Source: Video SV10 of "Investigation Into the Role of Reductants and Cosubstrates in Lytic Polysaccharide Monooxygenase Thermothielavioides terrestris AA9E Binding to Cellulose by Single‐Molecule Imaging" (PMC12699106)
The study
The authors image single molecules of a fungal copper enzyme, TtAA9E, on purified algal (Cladophora) cellulose fibrils on a coverslip, varying reductant, oxygen-scavenging buffer, pH and copper. There are no cells.

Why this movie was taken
It is one of four conditions compared in one field of view at pH 7.5, two buffers each without and with 1 mM ascorbic acid. Here the buffer is glucose oxidase/catalase (GODCAT), which removes oxygen and makes hydrogen peroxide that catalase then scavenges, with ascorbic acid added. Only the enzyme is fluorescent (Cy5, shown in grey); the fibrils are unlabelled. Single panel, TIRF microscopy, 1 s camera integration per frame; no clock or scale bar is printed. The paper gives the field as 31.8 × 31.8 µm. Cy5 can slowly photobleach.

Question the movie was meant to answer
How does TtAA9E associate with cellulose in GODCAT buffer at pH 7.5 with ascorbic acid, where, how much, and does it change over time?

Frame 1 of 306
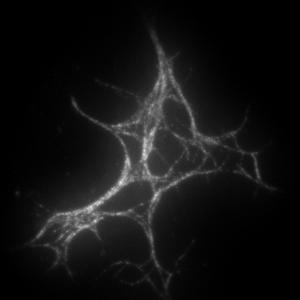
The system is a fungal copper enzyme, TtAA9E, meeting crystalline cellulose with no cells involved. In lytic polysaccharide monooxygenases generally, a flat face carrying a copper ion held by two histidines docks on the cellulose surface. A reductant such as ascorbic acid converts Cu(II) to Cu(I), which in related enzymes strengthens binding, and the reduced copper then uses hydrogen peroxide or oxygen to break glycosidic bonds. Here ascorbic acid supplies electrons while GODCAT removes oxygen and catalase limits peroxide, so the enzyme can probably be reduced but has little cosubstrate for cutting. The movie asks where TtAA9E binds under those conditions, how much, and whether that changes.

Enzyme already decorates the cellulose heavily: Cy5 alone traces the unlabelled network, from thick bundles to fine single strands. Thick bundles carry the most signal, probably because they offer more binding surface, and the grainy texture along them fits many closely packed molecules that cannot be counted individually. Very few spots lie on the bare glass, so binding strongly favours cellulose. Binding evidently began before this frame. One frame cannot tell whether these molecules stay put or exchange with solution, nor whether any are cutting, and ascorbic acid's effect needs the matched movie without it.

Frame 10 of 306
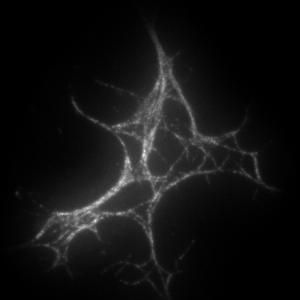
TtAA9E keeps its overall hold on the cellulose while its local occupancy shifts. Over these nine frames, at least about nine seconds of camera exposure, the labelled network keeps its layout and the thick bundles stay the most heavily loaded, but the Cy5 signal on the network already falls by about 3%. Along the strands, the grains of enzyme are partly rearranged. A sparsely marked link between the lower branch and the central junction becomes a nearly continuous row of spots, and a short strand in the right-hand mesh becomes easier to see, while the curved strand below the central opening fades.

The local gains and losses probably reflect molecules leaving and others landing on free sites. The strands hold their positions, so sideways movement does not explain them, though Cy5 blinking, bleaching or small height changes in the TIRF field could contribute. The early dimming fits bleaching at the start of illumination at least as well as net release. No fibril visibly breaks or shortens, but that does not exclude cutting, because bond cleavage is far below this resolution and the cellulose itself is unlabelled.

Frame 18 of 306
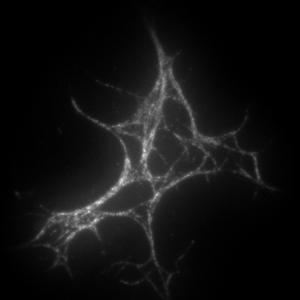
TtAA9E still holds the whole network, but its Cy5 signal keeps falling, by about another 2% over these eight frames and 5% since the start, so bleaching or release is outpacing new label arriving. The thick bundles remain the most heavily loaded and the bare glass stays nearly empty. The grain along the bundles is not redrawn at each frame: it is almost the same in successive frames and still largely recognisable eight frames later. The upper-right hooked strand brightens fairly steadily rather than flickering.

Most label therefore stays put for longer than a few seconds, while a smaller part changes within about ten frames. That fits a mix of long-held molecules and slower exchange; by atomic force microscopy, a related fungal enzyme, NcLPMO9F, sits immobile on cellulose for about one minute (PMC5638905). Cy5 blinking and bleaching would also alter the grain, and at this density single binding events cannot be followed. The labelled network keeps its layout, which says nothing either way about cutting.

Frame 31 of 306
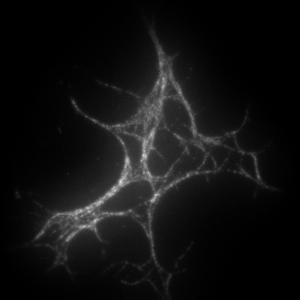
TtAA9E stays on the whole network, but labelled enzyme continues to decline: Cy5 falls by about 2% more over these thirteen frames, roughly 7% since the start, with thick and thin parts dimming alike. Such an even, early fall is what bleaching would give, though release spread over the network would look the same. No strand is gained or lost.

The link between the lower branch and the central junction brightens further to a peak near frame 25, then drops to scattered spots by frame 31. Its filling was therefore reversible within seconds, consistent with a few molecules landing and leaving on a strand with few occupied sites, although Cy5 blinking or a height change could do the same.

A few faint spots on the bare glass keep their places, and one flashes near frame 27 at a site that was already faintly marked, so a little enzyme is held off the network too, as stuck protein or on tiny cellulose fragments. Retention nevertheless strongly favours cellulose. Whether ascorbic acid lengthens that retention cannot be judged from this movie alone.

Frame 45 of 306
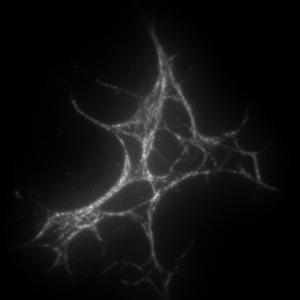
TtAA9E continues to hold the whole network, and the early loss of label pauses: Cy5 changes by less than 1% over these fourteen frames. The clearest changes are on thin strands. The link between the lower branch and the central junction goes from scattered spots to a faint line by about frame 40 and a nearly continuous one by frame 45, refilling again. The sparse stretch of the right-hand lower strand also becomes continuous. At the left foot of the curved strand bordering the central opening, a grain brightens sharply to a peak at frame 45.

These strands keep their paths to within about 0.1 µm while their label changes, so the signal moves and the cellulose does not appear to. Free enzyme finding open sites is the likeliest reason for the refilling, and the sharp grain may be a few molecules at one site. Cy5 blinking or a small change in height within the TIRF field would look similar. No strand is seen to break, and cutting remains untested.

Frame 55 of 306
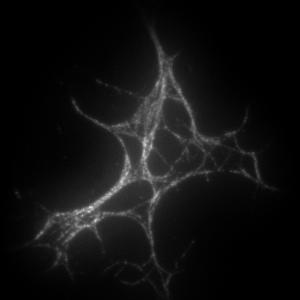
TtAA9E still coats the cellulose at close to its earlier density. Thick bundles keep most of the enzyme and the glass stays nearly bare, while the Cy5 signal falls by about another 2%, a loss that bleaching or a small excess of release could each explain.

The two thin stretches that had filled by frame 45 have thinned again: the link from the lower branch to the central junction is a faint, broken line, and the right-hand lower strand has regained its gap. Their filling was therefore temporary, as expected if these strands hold few molecules at once and a few departures open visible gaps. The central junction stays bright to about frame 50 and is about a tenth dimmer by frame 55, so a denser patch can also lose label within a few frames, by release, bleaching or a change in height. Both thin strands still span their original anchor points, so the gaps are better read as lost signal than as severed cellulose.

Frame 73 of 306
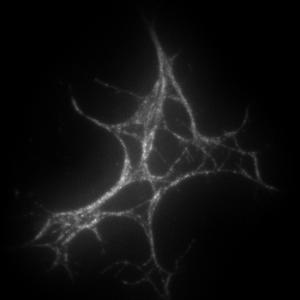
TtAA9E holds the whole network at an almost constant level over these eighteen frames: total Cy5 falls by less than 1%, a clear slowing after the first thirty frames. Only locally do the brightest grains dim, where the left bundle fans out at its lower end, so that part looks more even. Scattered molecules bleaching or leaving one by one would do this, and the two causes cannot be separated here.

Sparse strands keep fluctuating in both directions. The link to the central junction is again a faint line, and the gap in the right-hand lower strand is largely bridged, while the diagonal across the central opening and part of the bottom loops fade. The returning signal supports reading those gaps as lost label rather than cut cellulose. The strands return along the same paths, which favours enzyme landing on fixed cellulose, though a small height change in the TIRF field could contribute. Glass stays nearly bare, so retention remains specific to cellulose.

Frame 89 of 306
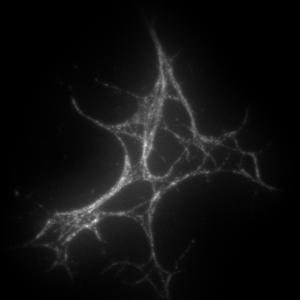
TtAA9E keeps most of its load on the thick bundles over these sixteen frames, and any further Cy5 decline is too small to separate from flicker. Against the shifting grain, a spot at the base of the short spur below the left bundle brightens to a peak around frames 85 to 89. This site was already among the brightest near frame 10, so it probably marks a place where enzyme repeatedly accumulates; a cluster of long-held molecules and replacement at a favoured site would look the same.

Thin strands remain changeable: the right-hand lower strand regains its gap, and the diagonal across the central opening is reduced to faint fragments. The bottom loops stay smoothly curved but lose some of their bright grains. Departure, bleaching and small height changes all remain possible, so the gap is not evidence of cutting.

One spot beyond the left bundle, on apparently bare glass, brightens again after dimming around frame 73; it could be stuck protein or a tiny unlabelled cellulose fragment that rebinds enzyme.

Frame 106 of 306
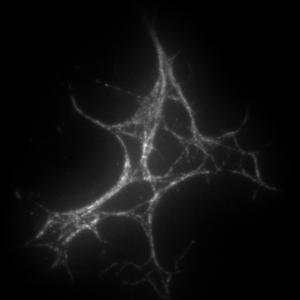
TtAA9E stays near a steady load on the thick bundles over these seventeen frames, with Cy5 on the network essentially unchanged. The bright spot at the base of the spur below the left bundle is still there but weaker by frame 106, as expected if a local cluster loses a few molecules or some of their dyes bleach.

The thin strands keep their paths while their label changes. The bottom loops carry fewer bright grains but stay on the same arcs to within about 0.1 µm, so the cellulose itself appears fixed in place. The link to the central junction brightens near frame 92, thins near frame 97 and brightens again near frame 103, while the right-hand lower strand keeps its gap. Swings of this speed on a fixed strand suggest turnover of a few labelled molecules, although blinking could add to them, and neither strand's state is lasting evidence about cutting.

The spot beyond the left bundle is broader and brighter than at frame 89, which could be a second molecule or two beside the first on a small fragment.

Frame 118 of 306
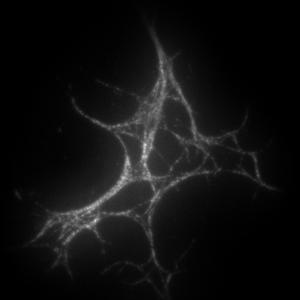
TtAA9E still coats the thick bundles in their usual pattern, with a slight further softening of about 2%. The central junction dims, and a bright grain at the foot of the middle bundle, present at frame 106, is lost. Scattered bleaching, release of enzyme or a small change in height could each cause this. The spot at the base of the spur below the left bundle persists, so enzyme remains concentrated at that site even if individual molecules are exchanging.

Thin strands again change in opposite directions. The gap in the right-hand lower strand is mostly bridged while the link to the central junction breaks into faint fragments, and a straight, faint line across the central opening becomes easier to trace from about frame 112. Part of the upper bottom loop regains label along its old arc. Opposite changes on neighbouring strands point to local exchange, blinking or height changes rather than a shift across the whole network. The bridged gap again argues against a cut there.

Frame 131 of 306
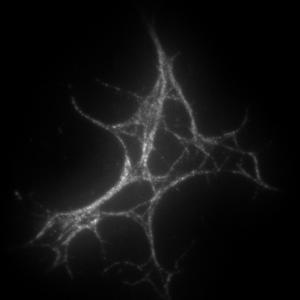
TtAA9E keeps its heavy load on the thick bundles over these thirteen frames, with no Cy5 loss beyond the flicker, so any bleaching or net release remains slow. The spot at the base of the spur below the left bundle also persists.

The thin strands change more. Around frames 122 to 125 the link to the central junction goes from fragments to a continuous line, its latest refilling, and the beaded strand bordering the right side of the central opening becomes more evenly labelled. Both stay traceable to frame 131, while the faint straight line across the same opening breaks into dots. The refilled strands lie where they lay before, so enzyme probably landed on open sites along fixed cellulose; blinking or a small height change could add to the signal.

The spot beyond the left bundle brightens by about half without moving, as if more labelled enzyme had joined a small fragment there. None of this shows cutting.

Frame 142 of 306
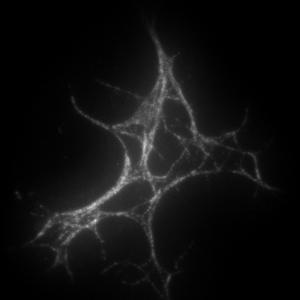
TtAA9E keeps its main load on the thick bundles over these eleven frames, with a Cy5 loss of about 1% and the glass still nearly bare. Gain and loss of label therefore remain close to balance, and the persistent spot at the base of the spur below the left bundle again shows enzyme concentrated at one site.

The clearest change is in the small opening left of the middle bundle. A strand that was a faint trace at frame 131 becomes a clear line reaching the bundle from about frame 137, and its signal is some 70% higher by frame 142. It brightens along essentially the same path, so new landings are the simplest reading, though a height change along its length could also raise the signal.

The link to the central junction strengthens briefly and then thins, and the right-hand lower strand keeps its gap, so neither gives new evidence about cutting.

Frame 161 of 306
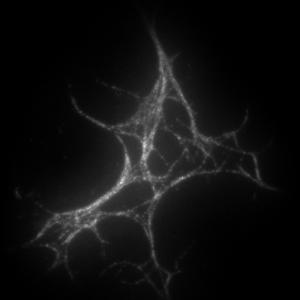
TtAA9E still holds its main load on the thick bundles over these nineteen frames, with a Cy5 decline of about 1%, so net loss of label remains slow. The persistent spot at the base of the spur below the left bundle stays bright to about frame 151 and is weaker by frame 158. If this was a cluster of long-held enzyme, some molecules have probably left or bleached, although a change in height could also dim it.

The right-hand lower strand regains signal across its gap and is bridged at frame 161, which again argues against a lasting cut there. The faint diagonal in the central opening brightens by frames 158 to 161 and is traceable farther from the middle bundle, while the strand in the small opening left of that bundle peaks near frame 148 and then fades. At the far end of the spur, a faint side arm becomes more visible, so the change there is in which arm carries label and need not mean that the spur bends. Exchange on fixed strands would explain these opposite changes, with blinking or height changes as alternatives.

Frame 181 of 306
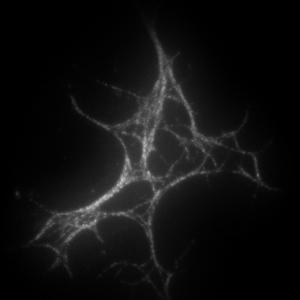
TtAA9E keeps its main load on the thick bundles over these twenty frames, with no measurable Cy5 decline, so bleaching plus net release is still slow. The central junction, a little brighter around frame 168, is dimmer by frame 178, and the spot at the base of the spur no longer stands out clearly; loss of molecules or active dyes, or a small change in height, could do this.

Thin strands go both ways. The curved strand along the lower edge of the central opening, continuous until about frame 174, becomes patchy, the faint diagonal above it nearly disappears, and the right-hand lower strand regains its gap. Meanwhile the link to the central junction fills to a continuous line by frame 181. With few labelled molecules on each, a few arrivals, departures or bleached dyes could produce such changes. Since that gap has closed before, it is still not evidence of cutting. The spot beyond the left bundle becomes smaller and fainter, as if part of its label had been lost.

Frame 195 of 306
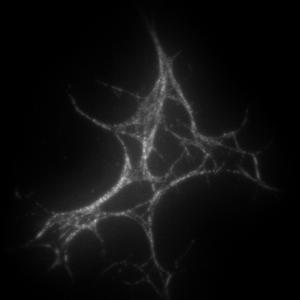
TtAA9E keeps its main load on the thick bundles over these fourteen frames, with any Cy5 loss within about 1%, so bleaching plus net release still removes little label. The clearest event is on the link to the central junction: its signal peaks near frame 186, the strongest filling so far at about 60% above its usual level, and then eases back but stays continuous to frame 195. A rise and fall of this kind along a fixed thin strand suggests several labelled molecules arriving and some leaving within seconds, though a brief drop toward the glass would also brighten it.

The spot at the base of the spur below the left bundle stands out again by frame 195, so its dimming was at least partly reversible; rebinding at a favoured site or a small change in height could restore it. The curved strand at the lower edge of the central opening regains a smooth arc where it leaves the middle bundle, while the diagonal returns only as a short stub and the bottom loops fade slightly. Scattered spots now partly bridge the right-hand lower strand's gap, again arguing against a lasting cut. The spot beyond the left bundle is slightly fainter and broader.

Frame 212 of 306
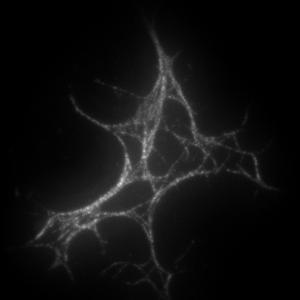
TtAA9E keeps its main load on the thick bundles over these seventeen frames, with no measurable Cy5 loss, so bleaching and net release together are still slow. The spot at the base of the spur below the left bundle holds nearly its level of frame 195, as turnover at a favoured site or long-held molecules would both allow.

The thin strands change more clearly. The bottom loops, faint at frame 195, brighten by roughly a tenth into more continuous arcs, and the side arm at the far end of the spur becomes visible. Both gain label without shifting sideways, so enzyme landing on fixed cellulose, or a small height change, fits better than drifting strands. The link to the central junction dims by frame 208 and recovers by frame 212, thinnest near the junction, whereas a single bright grain grows beside the remaining dark stretch of the right-hand lower strand. These local changes do not indicate a network-wide shift in binding, and the gap is not evidence of cutting.

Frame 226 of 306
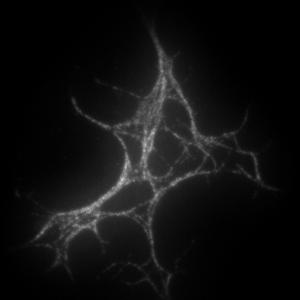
TtAA9E keeps its main load on the thick bundles over these fourteen frames, with no Cy5 loss beyond the flicker and the glass still nearly bare, so bleaching and net release remain slow. A brief event shows enzyme, or its dye, changing quickly at one place: a grain at the left foot of the curved strand bordering the central opening brightens at frames 215 to 217 and is gone by frame 219. A short-lived landing would look like this, as would Cy5 blinking.

Above the foot of the middle bundle, a narrow darker slit between two labelled strands is already visible at frame 212 and is clearer by frames 224 to 226. It probably shows component fibrils lying side by side with less label between them; the images do not show that they moved apart.

The spot at the base of the spur weakens, and the right-hand lower strand's gap widens while the upper-right hooked strand fills more evenly. These opposite changes again point to local exchange, bleaching or height changes rather than a network-wide shift in binding, and neither the slit nor the gap shows cutting.

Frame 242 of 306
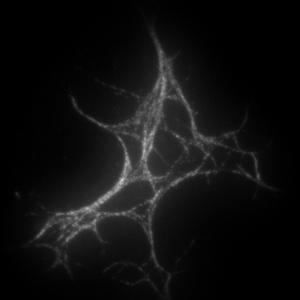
TtAA9E keeps its main load on the thick bundles over these sixteen frames, with no measurable change in total Cy5, so bleaching plus net release remains slow. Above the foot of the middle bundle, the narrow slit between labelled strands fades around frame 237 but is distinct again at frame 242. It therefore probably reflects a standing separation between fibrils whose contrast varies with the enzyme bound around it.

In the central opening, the faint diagonal becomes a straight, traceable line from about frame 229. The curved strand below stays a smooth arc until about frame 239, then loses much of the label on its rising end by frame 242. Exchange, bleaching or small height changes could explain both. The right-hand lower strand's gap stays wide, with only a very faint trace across it; since it has been bridged before, that is still no evidence of a cut. The spot beyond the left bundle brightens once more at the same place, as if enzyme had rebound there.

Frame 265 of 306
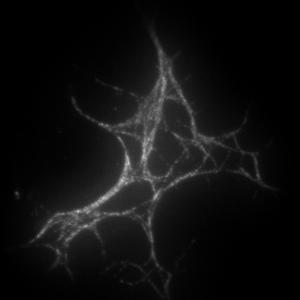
TtAA9E keeps its main load on the thick bundles over these twenty-three frames, with a further Cy5 softening of about 1.5%, so bleaching plus net release remains slow. The spot at the base of the spur below the left bundle falls to its lowest level so far around frame 253, while the spot beyond the left bundle brightens to its strongest so far near frame 265. Sites on and off the network thus lose and gain label independently, as turnover or bleaching and blinking of a few molecules would give.

The curved strand at the lower edge of the central opening regains its rising end from about frame 246 and is traceable as a fuller U by frame 265, so its enzyme was either replaced or had briefly stopped emitting. At the far end of the spur, label shifts from the side arm to a straight continuation. The right-hand lower strand gradually fills and is a faint continuous line by frame 265, again arguing against a lasting cut. Meanwhile the straight diagonal fades by frames 261 to 265, and the bottom loops become patchier. Exchange, bleaching or small height changes could cause these opposite changes.

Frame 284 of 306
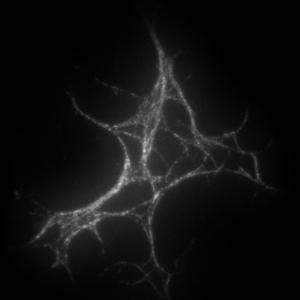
TtAA9E keeps its main load on the thick bundles over these nineteen frames, with no measurable change in total Cy5, so gain and loss of label are again balanced.

In the central opening, the curved strand loses its continuous U around frame 275, partly regains it by frame 281, then ends with its rising end standing apart. Over the same interval the straight diagonal above it returns from faint dots to a traceable line. The strands reappear along the paths they had before, so these changes fit enzyme leaving and landing on fixed cellulose, with blinking or small height changes in the TIRF field as alternatives.

The link to the central junction fills again by frame 284, and the spot at the base of the spur partly recovers, so neither had been permanently depleted of labelled enzyme. The spot beyond the left bundle falls to about half of its frame-265 brightness, through release, bleaching or a change in height. None of this shows cutting.

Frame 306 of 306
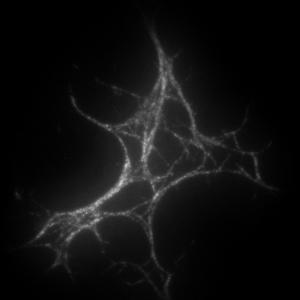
TtAA9E ends the movie with its main load still on the thick bundles, the glass nearly bare, and only a slight further Cy5 softening of under 1% over these twenty-two frames, most noticeable at the foot of the middle bundle. Across at least five minutes of exposure, label on the network has fallen by about 16%, with nearly half of that loss in the first thirty frames, and cellulose stays strongly preferred. Long-held molecules or steady replacement on the same fibrils could both sustain the rest.

Thin strands keep changing their label. The curved strand in the central opening is rejoined to its rising end by frame 306, so that separation was not a lasting break, and the side arm at the spur's far end is visible again. The bottom loops become patchier and fainter, through release, bleaching or a change in height.

The labelled network keeps its layout, which neither shows nor excludes cutting. With oxygen and peroxide kept low, little cutting would be expected. Whether ascorbic acid strengthens binding, as Cu(I) does in related enzymes, requires the matched movie without it.

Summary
TtAA9E is a copper enzyme that binds crystalline cellulose. In a related enzyme, NcLPMO9C, reduction by ascorbic acid raises both affinity and capacity for cellulose (PMC5798298); in this family, the reduced copper then reacts with oxygen or peroxide. GODCAT keeps both low here, so little cutting would be expected.

TtAA9E already coated the fibril network at frame 1, most heavily on thick bundles, and stayed there through frame 306 (at least five minutes of exposure). Cy5 on the network fell by about 16%: about 7% in the first thirty frames, then slowly. Dye bleaching or a small net release could explain the loss. The similar early fall in the matched movies favours a cause shared by all conditions, such as bleaching at the start of illumination. Grain along the bundles was nearly the same from one frame to the next and loosened over tens of frames, so much of the label was long-held or replaced at the same sites.

Thin strands gained and lost signal reversibly: the link to the central junction filled around frames 10 to 25 and again by frames 45, 125, 186 and 284. Traceable strands kept their in-plane paths to within about 0.1 µm, so these were mainly changes of label on fixed cellulose.

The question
The movie answers this partly. Where is clear: TtAA9E is strongly retained on cellulose, most signal lies on thick bundles, and the glass stays nearly bare (frames 1, 55, 131, 212 and 306). How much is only relative, because molecules on the bundles are too crowded to count. Over time, label declines quickly at first and then slowly (compare frames 1, 31 and 306), but bleaching hides the true change in bound enzyme. The initial loading was not captured, and individual residence times cannot be read.

In the matched GODCAT movie without ascorbic acid, the same network carries scattered, mostly separable spots and ends about as bright as it began, which is consistent with ascorbic acid raising binding in this buffer. In the other buffer (PCA/PCD), the movie labelled with ascorbic acid is the sparser one, so the effect depends on more than reductant alone. Enzyme loading, display scaling and the order of recordings are not known here, so this comparison is qualitative. Cutting cannot be judged.

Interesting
First, label comes and goes on cellulose that stays in place. I am fairly confident that traceable strands do not move sideways by more than about 0.1 µm; exchange, blinking and small height changes remain possible causes. Labelling cellulose in a second colour would separate height changes from binding, and sparse labelling would give residence times, which for NcLPMO9F are about one minute by atomic force microscopy (PMC5638905).

Second, a site at the base of the spur below the left bundle was bright from about frame 10 to 151, fell to a minimum near frame 253 and partly recovered by frames 284 to 306. It could be a favoured binding site, perhaps a defect or fibril crossing, or a height change. Confidence is low. Photobleaching recovery and correlated atomic force microscopy could test this.

Third, the gap in the right-hand lower strand repeatedly closed, including by frames 73, 161 and 265. Missing enzyme signal is therefore a poor marker of cut cellulose; I am fairly sure of that. Imaging labelled cellulose alongside product assays would test for cutting directly.

